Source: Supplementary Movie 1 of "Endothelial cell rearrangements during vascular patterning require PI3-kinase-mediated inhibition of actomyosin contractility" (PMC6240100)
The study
The authors ask how the lipid kinase PI3Kα acts in endothelial cells, the cells that line blood vessels, during vessel growth. They use a PI3Kα inhibitor and endothelial-specific gene deletion in mouse retinas, zebrafish embryos and cultured cells.

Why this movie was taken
It is a live scratch-wound assay on cultured endothelial cells isolated from mouse lungs. Left panel, labelled Control: control cells. Right panel, labelled Pik3ca: Pik3ca KD/iΔEC cells, which carry one kinase-dead Pik3ca allele and one allele deleted by a 4-hydroxytamoxifen-inducible Cre. Cells were grown to confluence for 24 h on gelatin-coated dishes, then the monolayer was scratched with a p200 pipette tip, leaving a vertical cell-free strip. Imaging is widefield phase contrast (10x air objective, 37 °C, 5% CO2), with no fluorescent marker. Images were acquired every 10 min; the file has 139 frames and no clock is visible in the frames seen. Scale bar 100 µm.

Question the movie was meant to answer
How do the cells and the cell-free strip behave over time after scratching, and does this differ between the two genotypes?

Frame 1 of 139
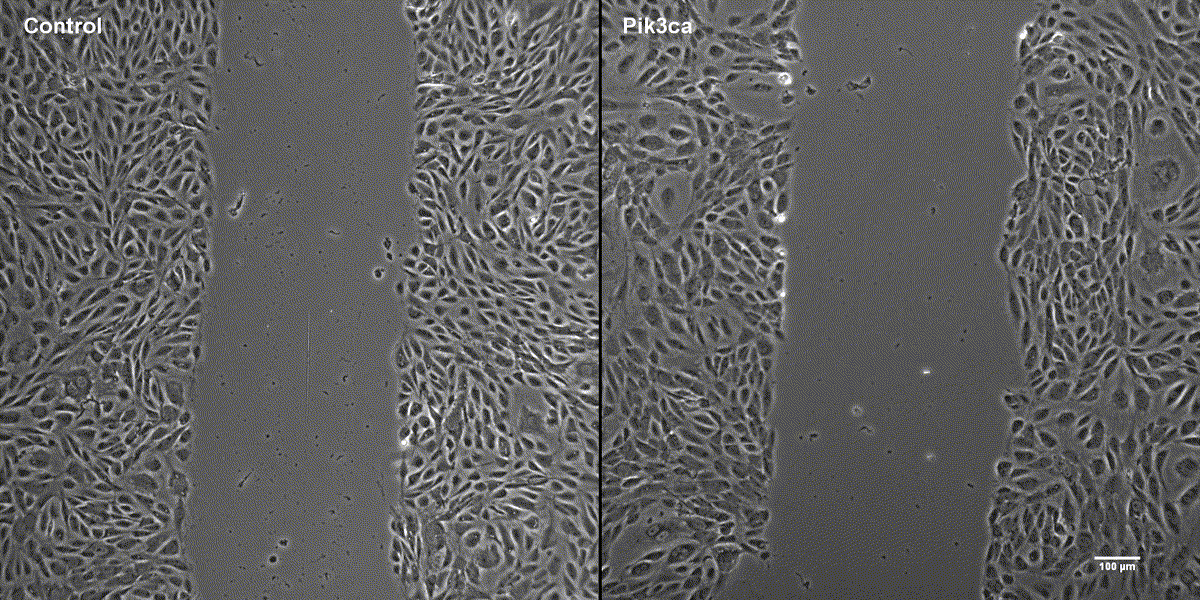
Two sheets of mouse lung endothelial cells have just lost their neighbours along a scratched strip, and the cells at the new margins have barely begun to respond. In a confluent monolayer, VE-cadherin junctions and crowding restrain movement. Opening a free edge normally releases that restraint: in other endothelial cultures, border cells activate Rac and Arp2/3, push lamellipodia onto the bare matrix, and pull followers along through their junctions while the rear contracts and lets go. PI3Kα, which makes PIP3 downstream of receptors such as VEGFR2, could support protrusion, rear contractility, junction remodelling or proliferation, and the movie tests what fails without its activity.

Both genotypes form continuous sheets of mostly spindle-shaped or polygonal cells, so the mutant cells can attach and reach confluence. The margins are fairly straight, with compact border cells and no broad lamellipodia resolved at this magnification. A few rounded, phase-bright cells at the mutant edge were probably damaged by the tip. The control sheet looks more densely packed, while the mutant sheet includes more large, spread cells. The mutant gap is also somewhat wider, roughly 500 µm against 440 µm, so edge advance will be a fairer comparison than closure time alone.

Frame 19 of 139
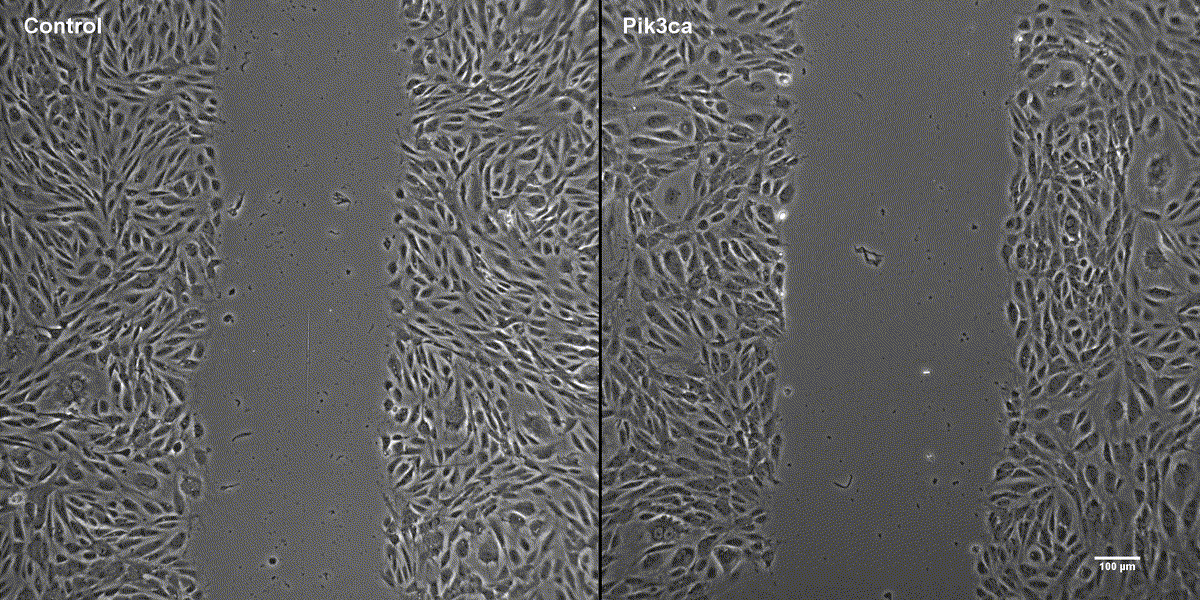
Control endothelial cells begin migrating collectively within the first hour and a half, while the mutant sheet first stays almost still. Over three hours the control strip narrows by roughly 40 µm, already by 15–20 µm in the first half, and both borders contribute. Control cells have become longer and more slender. Behind the right-hand margin they lie in streams slanting toward the free space, as in scratched HUVEC sheets, where followers elongate and migrate behind lamellipodial leaders [PMC5738342]. Polarity and pulling forces are therefore probably spreading through the junctions, and the border is becoming ragged as single cells edge forward.

The mutant cells are not immobile: they rearrange within the sheet, and those at the lower left fill a notch in the margin. Their strip hardly changes for 90 minutes, then closes by about 10 µm, and much of the border stays compact. Reduced PIP3 signalling could be delaying protrusion or junction and rear-contractility turnover, but this late start cannot separate these or exclude the effect of lower starting density.

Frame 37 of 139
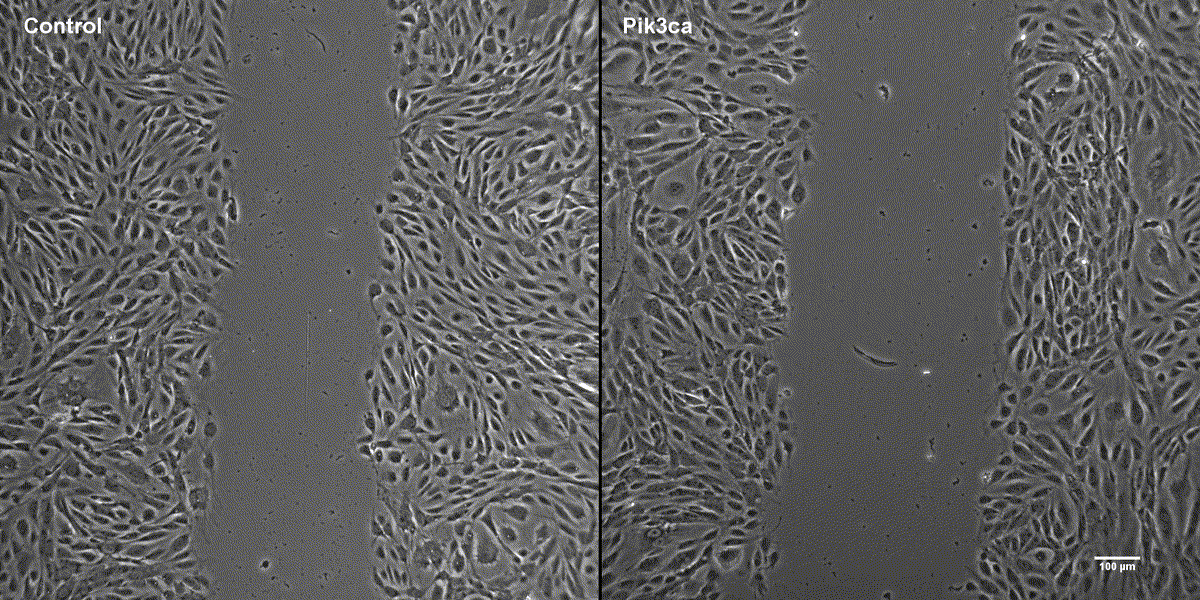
Both sheets are now migrating collectively, and the mutant has almost caught up in pace: the control closes roughly 35–40 µm of gap in three hours against about 30 µm for the mutant. So far the difference between genotypes therefore comes mostly from the mutant's late start. Comparing advance rather than remaining width allows for the wider mutant gap, though not for its lower density.

In the control's right-hand sheet, followers keep their slanted streams and the border moves with them, contributing most of this interval's closure, with single cells projecting ahead. The left border moves less. The advance is gradual, as expected if border cells pull followers through intact junctions.

The mutant response is uneven. Followers at the lower left have become slender and point toward the gap, and the upper left border creeps forward, so polarisation is not abolished. Along the right margin many cells still lie parallel to the edge, although this border also gains ground. Small cells slide around a large spread cell that stays in place. Low PI3Kα activity thus permits collective advance once it has begun, and probably slows its onset or its coordination, but phase contrast cannot say through which step.

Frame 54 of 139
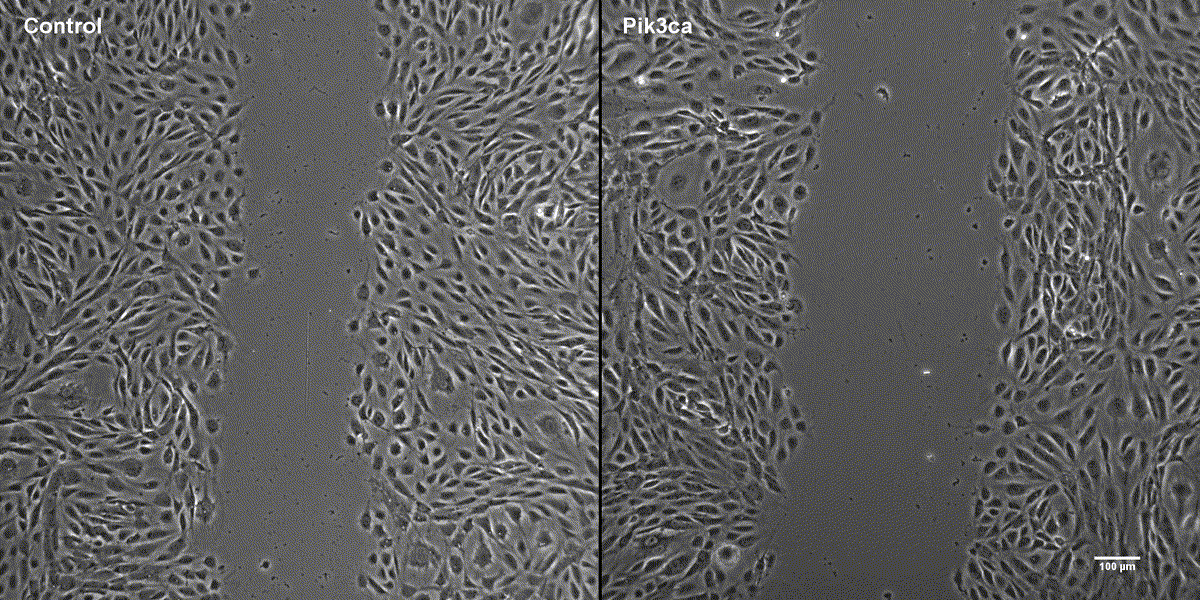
Control endothelial cells have moved into faster collective advance, while the mutant sheet keeps its earlier slow pace, so the gap between genotypes is growing. Over almost three hours the control strip closes by roughly 60 µm, with both borders contributing, against perhaps 20–25 µm for the mutant.

Near the control's right border, cells are now more widely spaced and shorter, while slanted streams persist behind them. This suggests that the front is spreading onto free matrix and relieving crowding, as expected if protrusion at the edge is matched by release at the rear and sliding at junctions.

Mutant cells still shuffle and polarise: a few cells reach ahead at the upper left, and slender cells at the lower right now fan toward the gap. Yet much of the right margin stays parallel to the edge, and the large spread cell in the left sheet barely moves as smaller neighbours rearrange around it. Low PI3Kα activity thus seems to limit forward progress more than motility itself, probably through protrusion or rear release; lower density may also contribute.

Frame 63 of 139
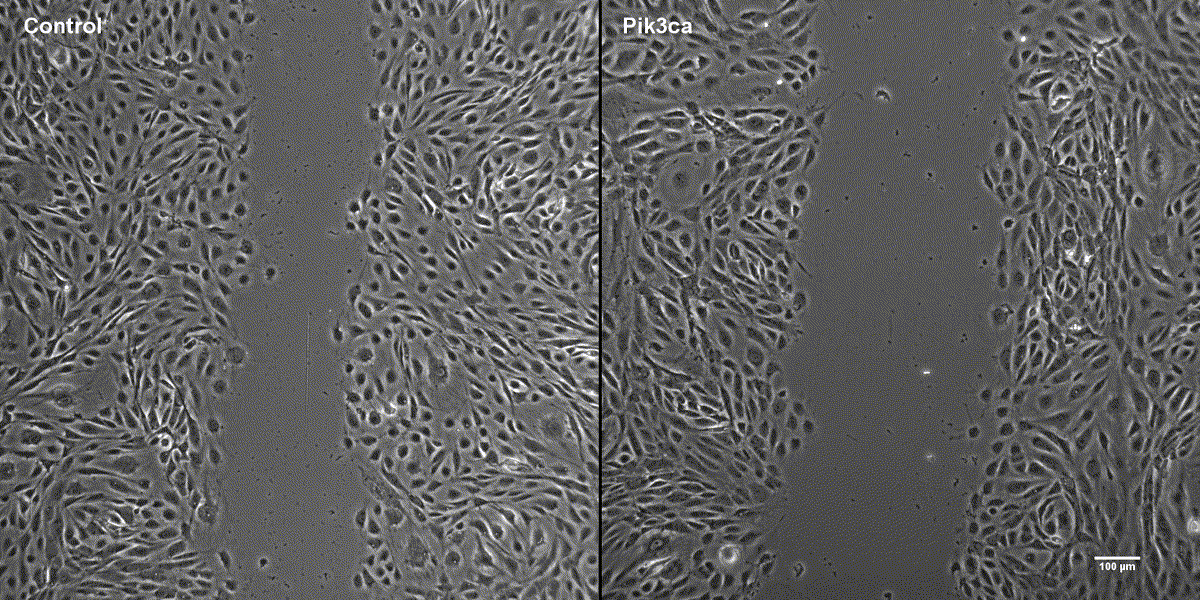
Control endothelial cells have speeded up, while the mutant sheet keeps a slow, steady pace. In an hour and a half the control strip closes by roughly 40 µm, about 25 µm per hour against some 17 µm per hour before, with both borders contributing. The mutant strip closes by perhaps 15 µm, near 10 µm per hour, so it shares the migration but not the acceleration.

Control border cells are loosely spaced, and one at the left margin has crawled roughly 40 µm, well ahead of its neighbours. Such cells probably combine active protrusion with weakened junctional hold, while the slanted streams behind keep feeding the front.

Mutant cells still make protrusions: a thin process at the upper left border reaches toward the gap, yet the border beneath it advances little. Followers rearrange around the large spread cell, which stays put. This fits reduced PI3Kα activity limiting how protrusion becomes body displacement, perhaps through poor rear release, but phase contrast cannot show contractility or adhesion.

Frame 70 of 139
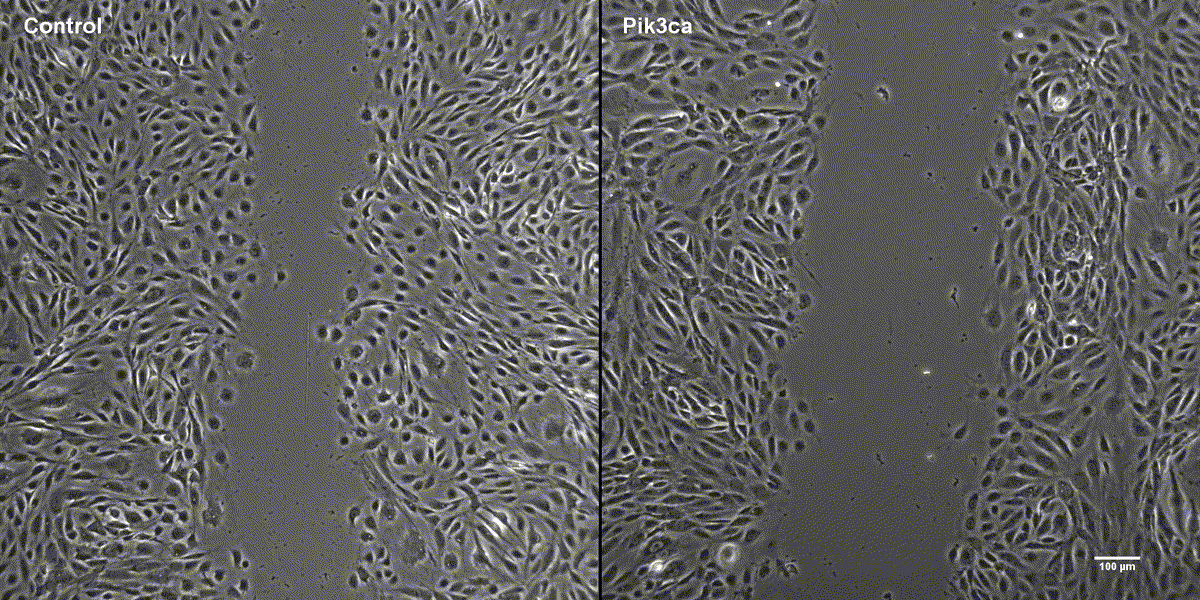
Both sheets keep migrating as before, with the control now at its fast pace. In about 70 minutes the control strip narrows by roughly 30 µm along most of its length, with both borders moving, while the mutant strip gains a little over 10 µm.

The control border cell noted earlier crawls another 25 µm. A small group from the opposite margin comes to meet it at a similar pace, while their neighbours follow without opening a gap in the sheet. Behind the right border, cells remain loosely spaced and streams still slant toward the free edge, so followers appear to fill the space that leaders vacate.

Mutant cells can also break ahead: one at the lower right is now elongated and clear of the border. Such cells remain few, and nearby border cells follow slowly. The large spread cell changes outline but stays put. Low PI3Kα activity therefore does not abolish individual crawling. It probably makes displacement rarer or weakens coordinated following, though lower density could contribute.

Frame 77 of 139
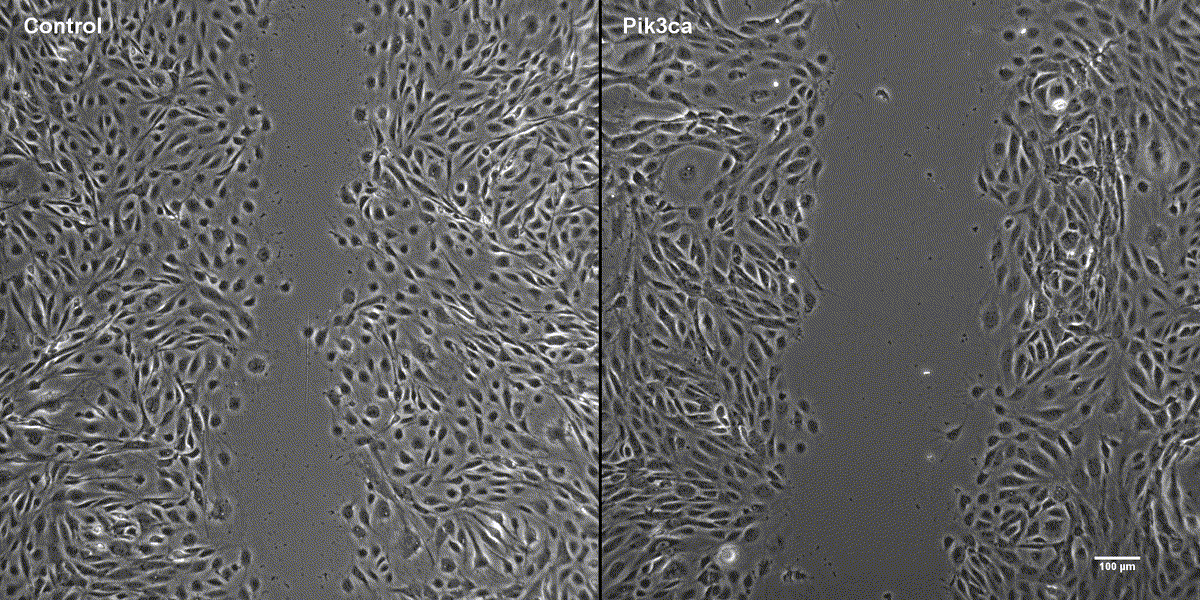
Both sheets stay in the same migratory phase, but control leaders are now bringing the two fronts close together. A small chain of cells from the control's right-hand sheet extends another 25–30 µm into the strip, still linked to followers behind. Almost opposite, a spread left-hand cell crawls roughly 25 µm toward it, narrowing that stretch much more than the border as a whole, which closes by about 25–30 µm. The earlier left-hand leader moves mostly along the strip, so cells ahead of the sheet can apparently lose some of the directional bias that neighbours provide.

The mutant strip gains about 10–15 µm, keeping its slow but steady pace. Its lower-right scout advances perhaps 15 µm and, like a nearby border cell, holds several thin processes in different directions. Protrusion therefore persists with low PI3Kα activity, but its processes may compete or its rear may release poorly. The large spread cell rounds in outline and drifts only slightly toward the gap.

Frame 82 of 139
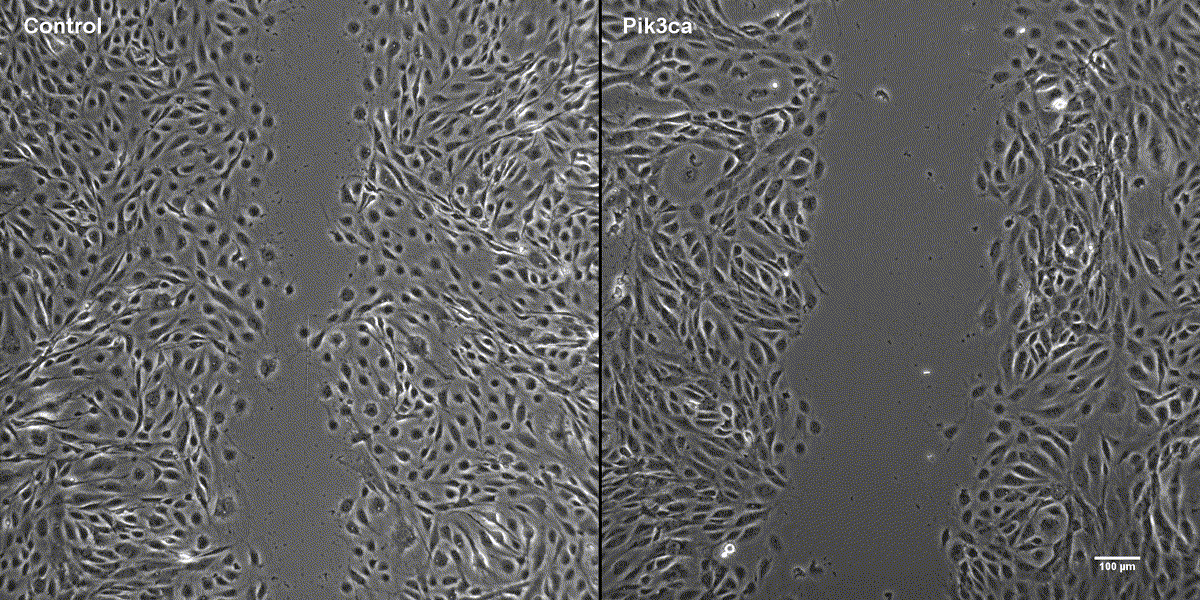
Control sheets keep converging, while mutant cells divide behind a border that hardly moves over these 50 minutes. Deep in the left mutant sheet, two cells round up and pinch into paired bodies within about 20–30 minutes, as expected for mitosis with cytokinesis, so low PI3Kα activity does not block division, although a few events cannot compare rates. A different fate is likely near the lower left. A rounded, phase-bright cell some 50–60 µm across, which had persisted for hours, collapses within 10 minutes into two small, unequal bright bodies. Its size and long rounding argue against mitosis, so it is probably dying or detaching. All these cells lie behind the margin.

In the control, the spread left-hand cell crawls another 25 µm toward the opposite leader, which has nearly stalled but remains linked to its followers. The strip as a whole narrows by roughly 20 µm, faster below these cells than above. The mutant strip shows almost no measurable closure, although its lower-right scout, still holding several processes, creeps perhaps 10–15 µm forward.

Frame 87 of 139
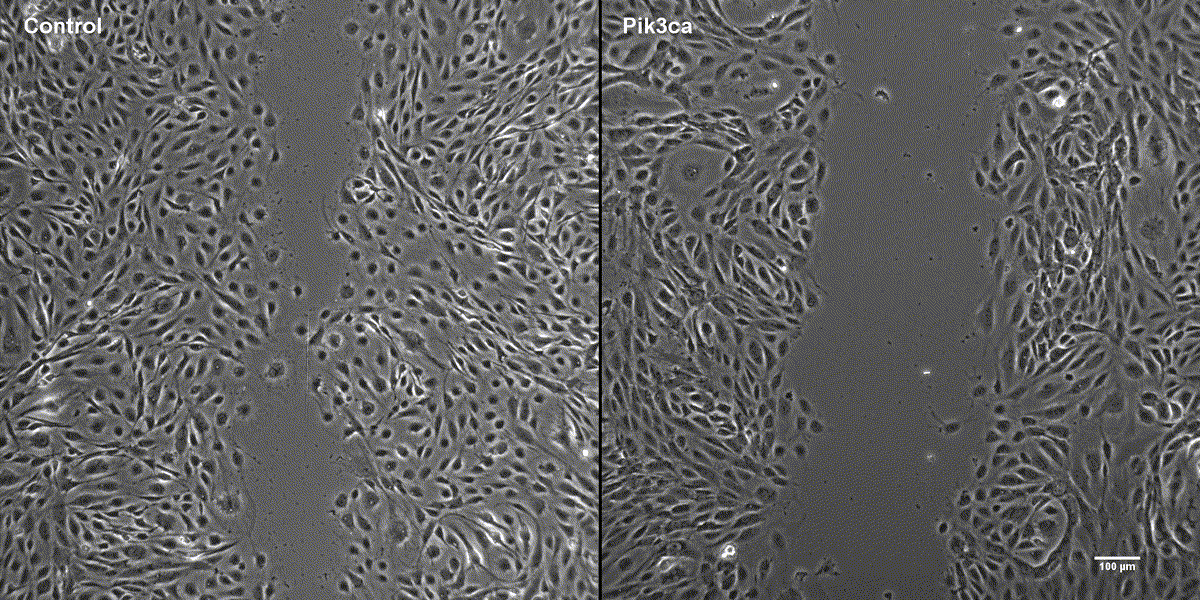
Control endothelial cells are close to bridging the strip, while the mutant borders creep. Over 50 minutes the spread left-hand control cell and the leader above it each crawl roughly 15–20 µm toward the small right-hand leader. That leader holds its place with followers close behind, so contact may come soon but has not clearly been made. Elsewhere the control strip narrows by about 10 µm above the leaders and 25 µm below them, so the whole sheet still follows.

Near the control's right border a cell becomes compact and phase-bright, possibly entering mitosis, so rounding is not confined to mutants.

In the left mutant sheet, the two deep cells that had cleaved flatten into slender dark pairs within about 20–30 minutes, which supports division. The two bright bodies nearer the lower left persist without respreading, which supports collapse or death.

The mutant strip closes by about 10 µm, spread over most of its length. The lower-right scout reshapes its processes but barely moves, so displacement, rather than protrusion itself, appears limited in this forward cell.

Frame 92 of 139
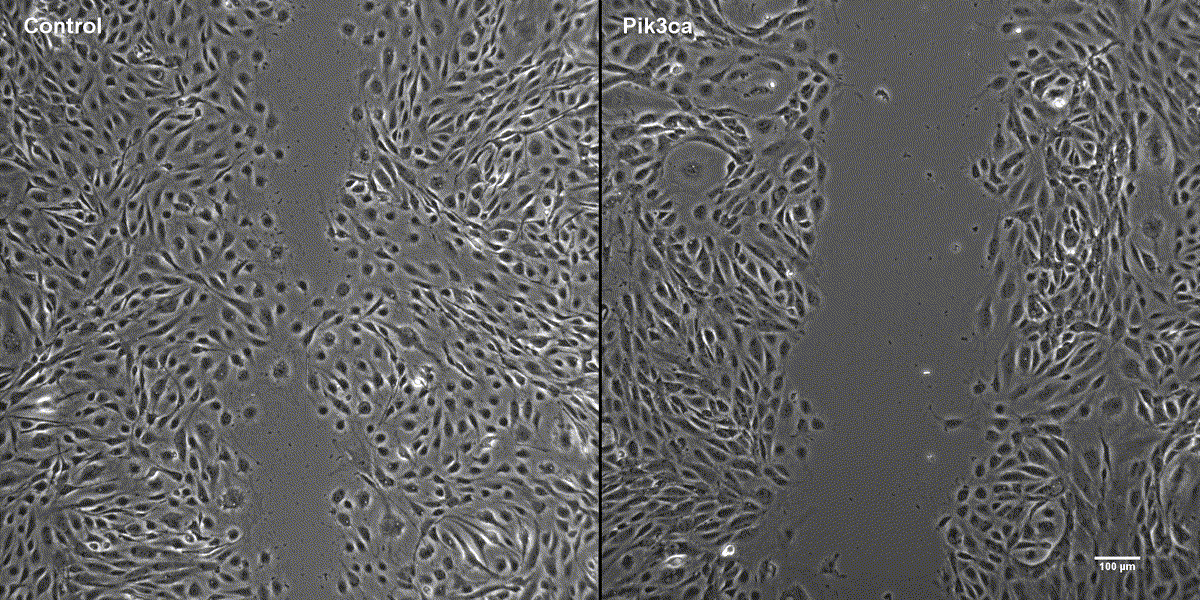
Control endothelial cells are now making what is probably the first bridge across the strip. Near mid-height, the left-hand leaders and the small right-hand group lie within a cell's width of each other, and thin processes seem to meet. New VE-cadherin junctions may follow, as in other endothelial sheets, but phase contrast cannot show whether these cells have joined or merely touched. The spread left-hand cell just below advances only about 10 µm over these 50 minutes, so the meeting remains local. Above and below, the control strip stays open but narrows by roughly 20 µm, with spaced border cells still moving ahead of streaming followers.

The mutant strip closes by some 7–10 µm, leaving a gap roughly twice as wide as the control's. Followers keep shifting, while the lower-right scout reshapes its processes almost in place. Low PI3Kα activity thus slows net advance more than shape change, with lower density still a possible contributor.

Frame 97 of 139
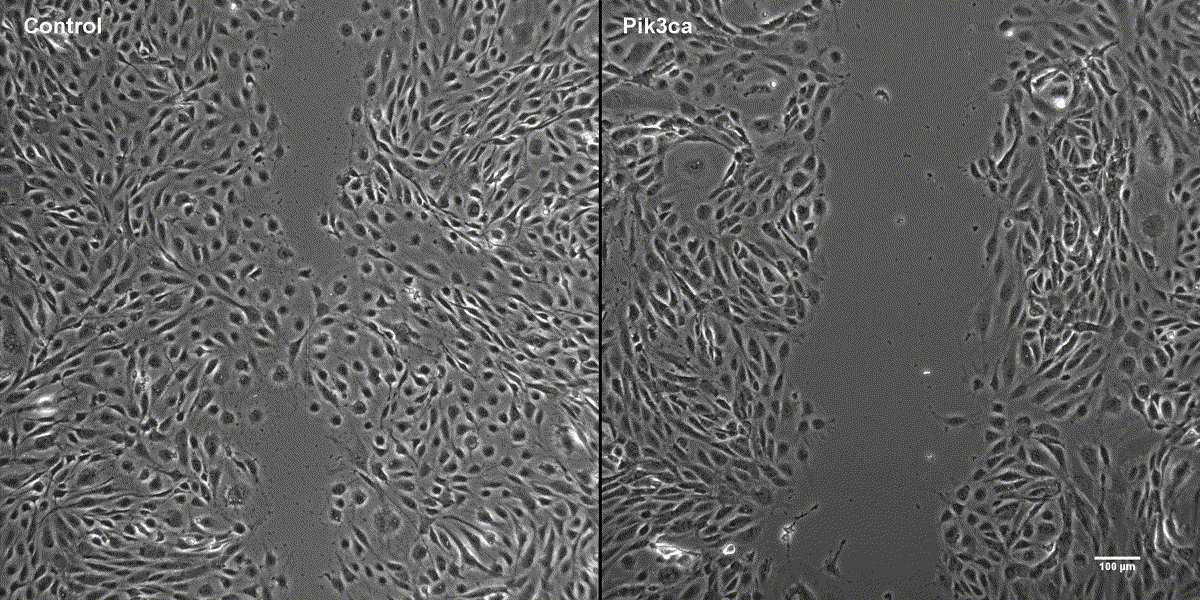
Control endothelial cells are turning their first contact into a bridge several cells wide, which divides the strip into an upper and a lower pocket. At mid-height, cells from both sides now occupy the former gap with no clear bare space between them. This supports the earlier contact call, although phase contrast cannot show whether VE-cadherin junctions have formed. The lower pocket narrows by roughly 20 µm from both sides, while the upper one shortens from below and its side borders hardly move.

A compact, bright cell in the control's right-hand sheet gives way to adjacent dark cells within about 20 minutes, so it probably divided. Another, further up in the same sheet, brightens and breaks into granular lobes, which could be mitotic blebbing or death.

The mutant strip closes by about 10 µm, although the lower-right scout slides back 15–20 µm toward its own border. Ahead of the lower-left border, a mutant cell elongates, then within 20 minutes draws in, brightens and becomes granular while a trailing process stays attached. Rounding that leaves a retraction fibre fits entry into mitosis, but death or detachment is not yet excluded.

